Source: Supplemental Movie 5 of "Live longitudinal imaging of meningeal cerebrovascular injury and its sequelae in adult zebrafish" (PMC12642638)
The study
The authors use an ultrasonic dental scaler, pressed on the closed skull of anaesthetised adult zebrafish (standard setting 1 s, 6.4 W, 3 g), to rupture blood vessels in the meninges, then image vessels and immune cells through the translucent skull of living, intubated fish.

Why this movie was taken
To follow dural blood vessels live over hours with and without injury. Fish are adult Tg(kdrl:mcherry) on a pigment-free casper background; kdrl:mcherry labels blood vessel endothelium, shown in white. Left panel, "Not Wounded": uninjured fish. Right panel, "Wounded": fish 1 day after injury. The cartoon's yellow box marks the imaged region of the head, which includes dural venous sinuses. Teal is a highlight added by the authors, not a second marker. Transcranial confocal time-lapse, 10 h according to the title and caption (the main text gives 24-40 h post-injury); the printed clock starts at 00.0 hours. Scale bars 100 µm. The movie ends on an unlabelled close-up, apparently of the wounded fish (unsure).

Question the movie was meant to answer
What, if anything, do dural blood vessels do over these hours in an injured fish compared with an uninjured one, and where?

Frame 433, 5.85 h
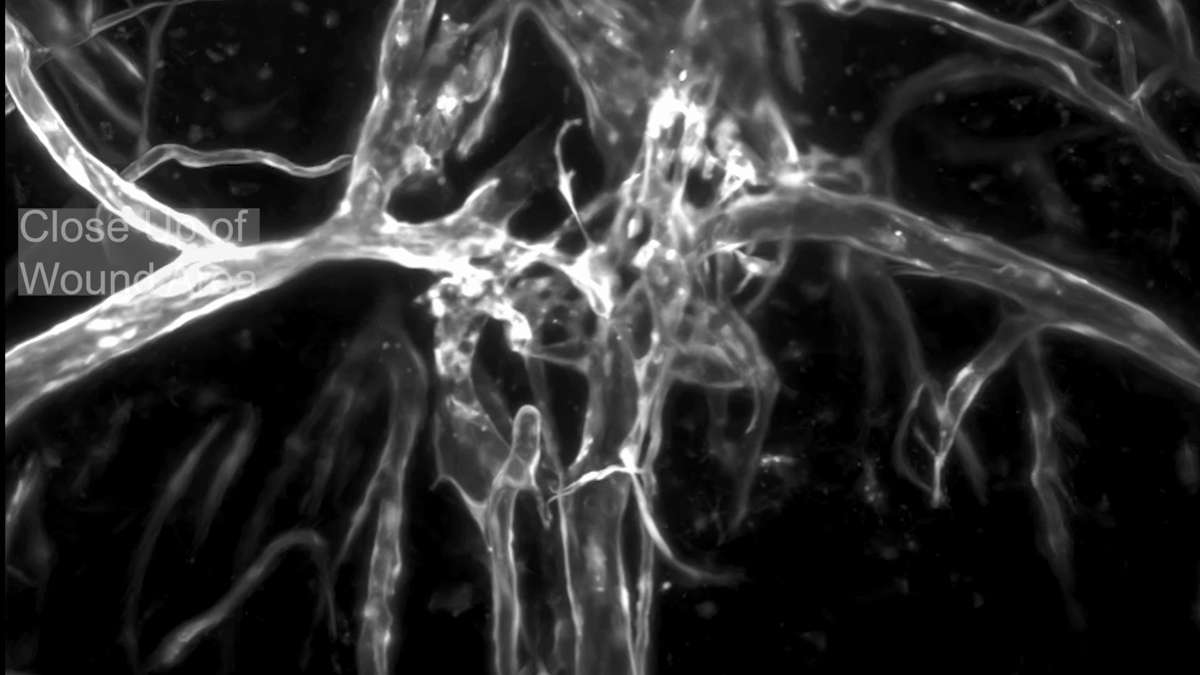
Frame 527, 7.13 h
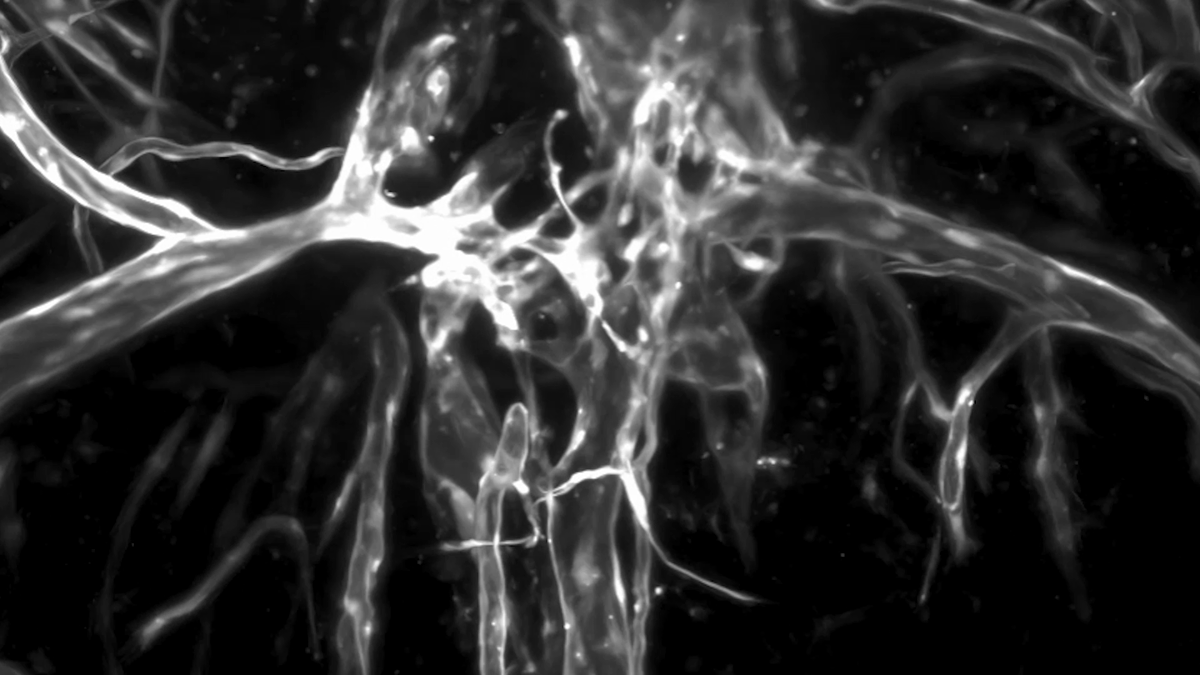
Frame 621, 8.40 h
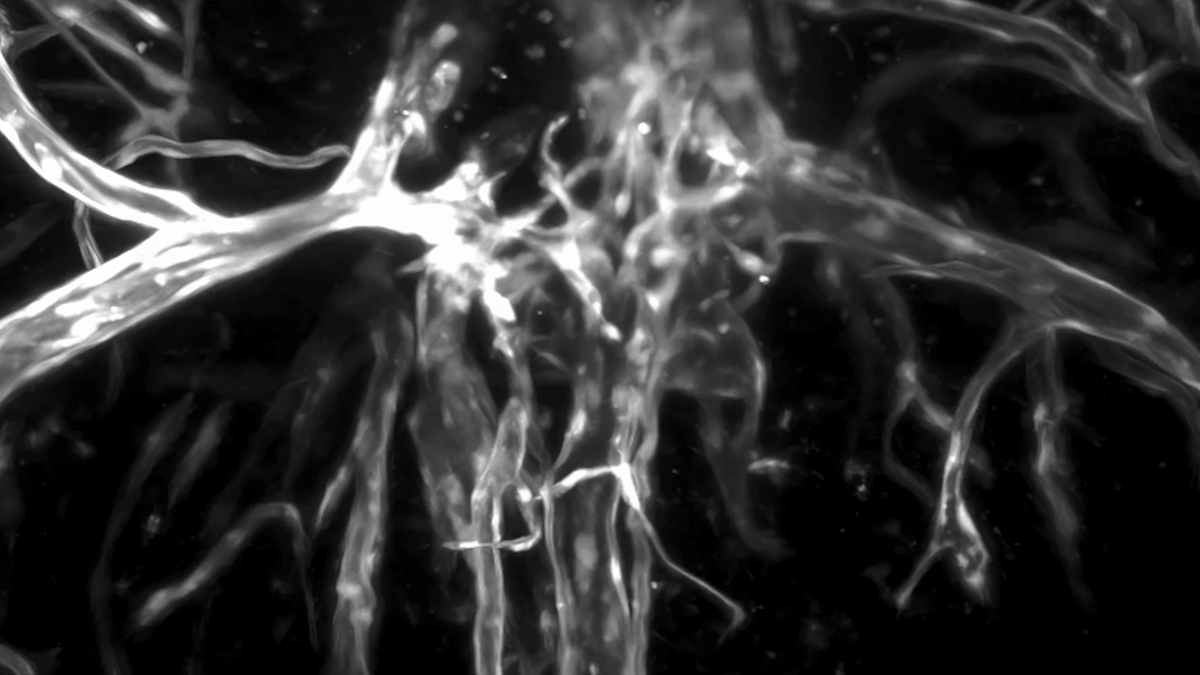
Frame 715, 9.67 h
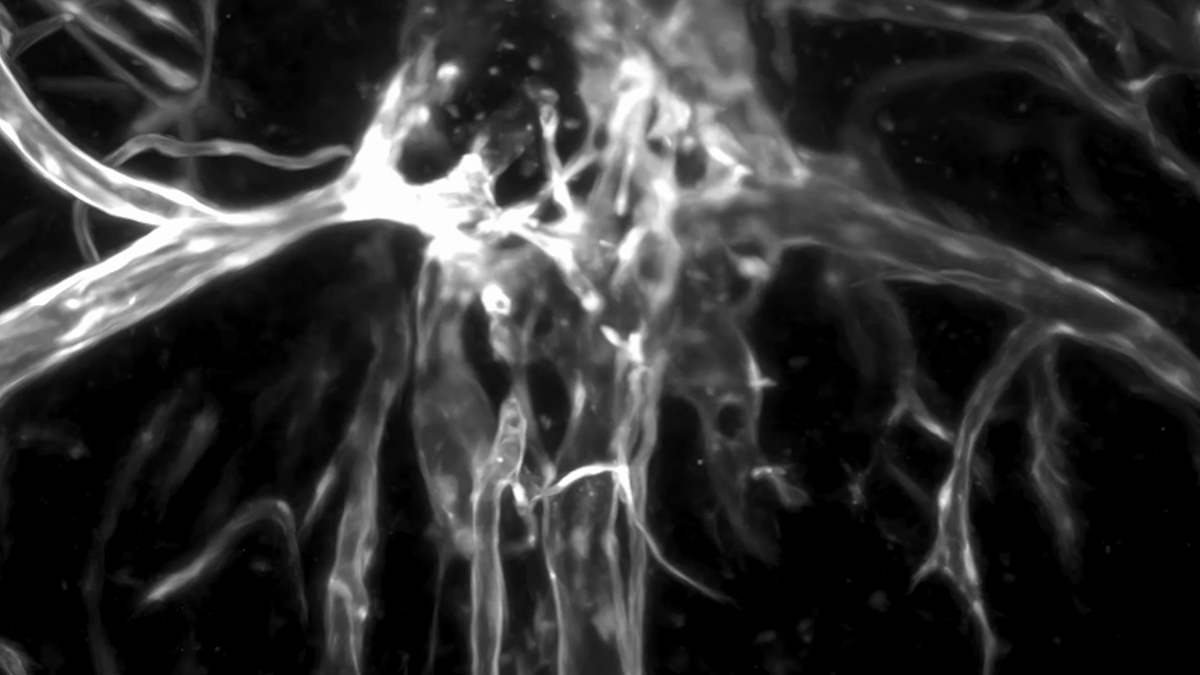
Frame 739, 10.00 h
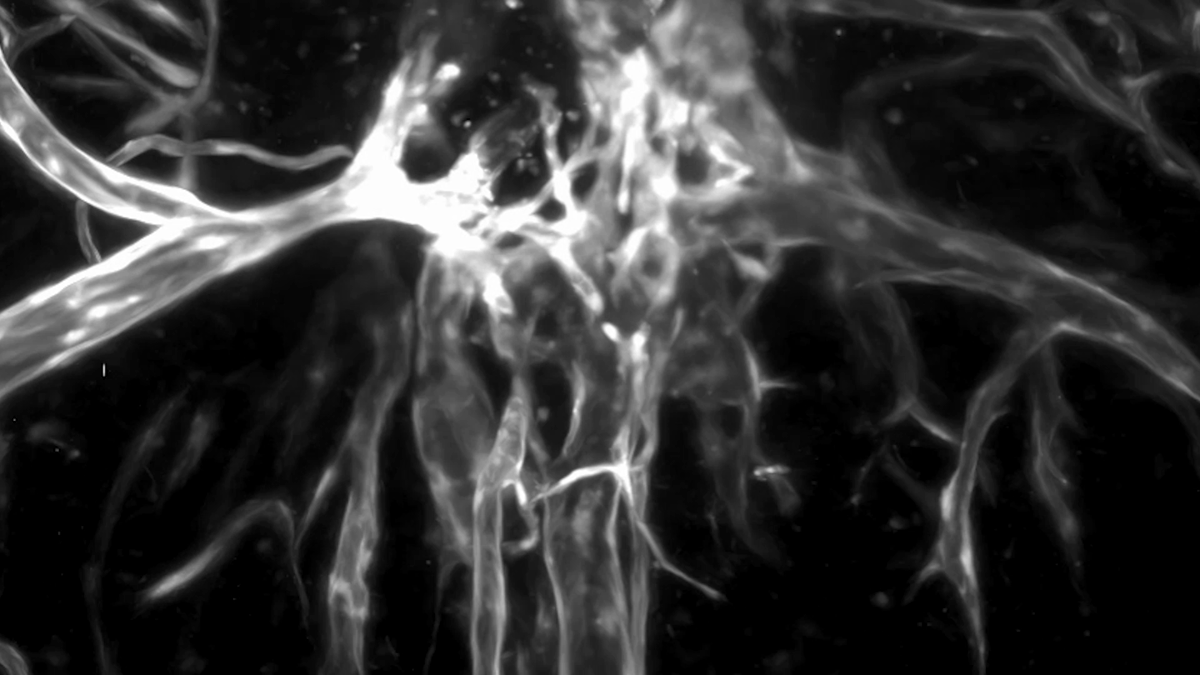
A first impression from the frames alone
The sprout's winning prong is the one pointing away from the wound centre. Seen: the prong nearer the midline leads first, then shrinks to a spur. The prong further from the midline takes over and grows away from the lateral sinus, not across the marked wound patch. Known: sprouts usually follow VEGF, so growth into the vessel-poor patch would be the simple expectation. Inference: the patch may be repulsive or lack a scaffold, the cue may lie elsewhere (for example macrophages or deeper hypoxic tissue), or the sprout may follow an existing track such as an emptied vessel sleeve.

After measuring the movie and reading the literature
Regrowing vessel's outer branch outlasts its inner branch
In the one regrowing vessel followed near a brain-lining injury in one adult zebrafish, the branch nearer the midline retracted twice while the outer branch grew on backwards, but neither branch pointed at the marked wound, so this does not show that the wound repels vessels.

This rests on one sprout in one fish. The tests that would decide the question, many sprouts, a map of the vessels before injury and the 3D stack, could not be run.

In an injured adult zebrafish, a tributary below the right transverse sinus regrows during 10 hours of imaging from one day after injury. The reader said its prong nearer the midline leads and shrinks, while the outer prong wins and grows away from the wound. The sequence is real; the meaning is not supported.

The sprout sends out a medial process by 2.3-2.7 h and withdraws it by about 3.6 h. A second medial process peaks at 6.6-7.0 h, about 62 um from the fork, and is a spur by 8 h: 2 of 2 retracted. The lateral prong reaches 97 um. A neighbouring tributary and one in the uninjured fish stay still by the same measure, so this is growth, not image movement.

The comparison 'toward versus away' fails. At its longest the medial prong lies 86 degrees from the direction to the marked centre, and its tip stays outside the disc: neither prong tested the patch. The outer prong does end farther away, 224 um against 163 um. It ends almost parallel to the one neighbour measured, but only late: 31 degrees from straight back at 7 h, 12 at 10 h. Trial protrusions followed by commitment, as described for zebrafish brain tip cells, are the simplest reading; that it resumes the tributary's old course is inferred.

The paper weakens the idea of a winner. Fig. 5O shows this sprout to 40 hours after injury, beyond the movie. At 36 hours the 'winning' tip forks again, one arm toward the midline side, and at 40 hours it is no longer than at 34. Fig. 5N draws the injury over the confluence of sinuses, so the purple disc is a rough guide. Fig. 5P-V shows the avascular area filled by 3 days in other fish, against lasting repulsion but not against a brief one. A thin vessel in the disc shows no clear inward growth.

VEGF need not peak in the patch: in injured mouse dura it is high in skull bone cells. An unlabelled vessel sleeve is possible; early signal on the track is slightly above background, without a visible line. Immune cells and pressure are untested.

No other movie can repeat the test. The fork is shown in the paper but not discussed; only the angles are new.

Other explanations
Rivals 2 and 3 can act together with the best explanation, so the figures do not sum to 100%.
1. Wound patch repels sprouts (about 8%). For: the outer prong ends farther from the disc. Against: the losing prong was tangential and never entered it; Fig. 5P-V shows the avascular area refilled by 3 dpi, at later times and in other fish. Neutral: a thin bright vessel lies in the lower disc throughout, but by eye it makes no clear net advance inward, so it is not evidence of growth into the patch. Brief repulsion is not excluded.
2. Follows an emptied vessel sleeve (about 25%). For: late parallel course. Early kdrl signal on the future track averages 1.35 grey levels (95th percentile 9.9), above background (0.10 on the right, 0.86 on the left), against 67 later; no line is visible by eye, and the excess may be specks or cells. Limit: an unlabelled sleeve is invisible here. Mouse cornea favours new sprouts over reuse (abstract only).
3. Local immune cells set the outcome (about 15%). For: a faint cell-like blob beside the sprout around frames 545-581, when the first medial process has retracted (by eye); macrophage loss gives poorly directed sprouting in wounds. Against: no immune marker.
4. Flow or pressure: severed vessels elongate mainly downstream in adult zebrafish skin. Flow is unknown here, and it explains which vessel grows rather than which prong.
5. Drift or display artefact: unlikely. Projection: a prong leaving the imaged depth would look like shrinkage; not excluded.

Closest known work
Nearest: PMC12642638 (opened; source), whose Fig. 5O shows this same fork and switch; PMC13107746 is its published version (passages read). Left as new: only the measured angles and distances of one sprout.
Nearest for the behaviour: PMC12702683 (passages read): larval zebrafish brain tip cells extend and retract protrusions in various directions, then commit, using Cxcr4a/Cxcl12b. Same: trial protrusions, one retained. Differs: larva, development, known target.
PMC7395111 (passages read): mouse dura revascularises by VEGFR2-dependent sprouting; VEGF-A is high in skull osteoprogenitors/osteoblasts and not raised in dural macrophages. Differs: mouse, fixed tissue. It shows VEGF need not peak in the patch.
PMC9098626 (passages read): adult zebrafish skin wounds, downstream stumps elongate. Differs: pressure, not prong choice.
PMC6028026 (passages read): macrophage loss gives poorly directed filopodial sprouting in wounds. Differs: not meninges.
PMC6863948 (not opened; abstract only): regrowth favours new sprouts over abandoned vessels.

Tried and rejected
First close-up to overview registration was limited by the frame edge (scale 2.04) and replaced by a check (2.20); angles were measured only in the overview, where disc and tips share coordinates. First tip-tracking run failed on empty masks; redone. A check stopped before its second plot; redone. Dropped: the thin vessel in the disc as evidence against repulsion, because it shows no clear net inward growth. Dropped: 'no earlier signal on the track', because it is slightly above background. Other movies cannot test the finding.

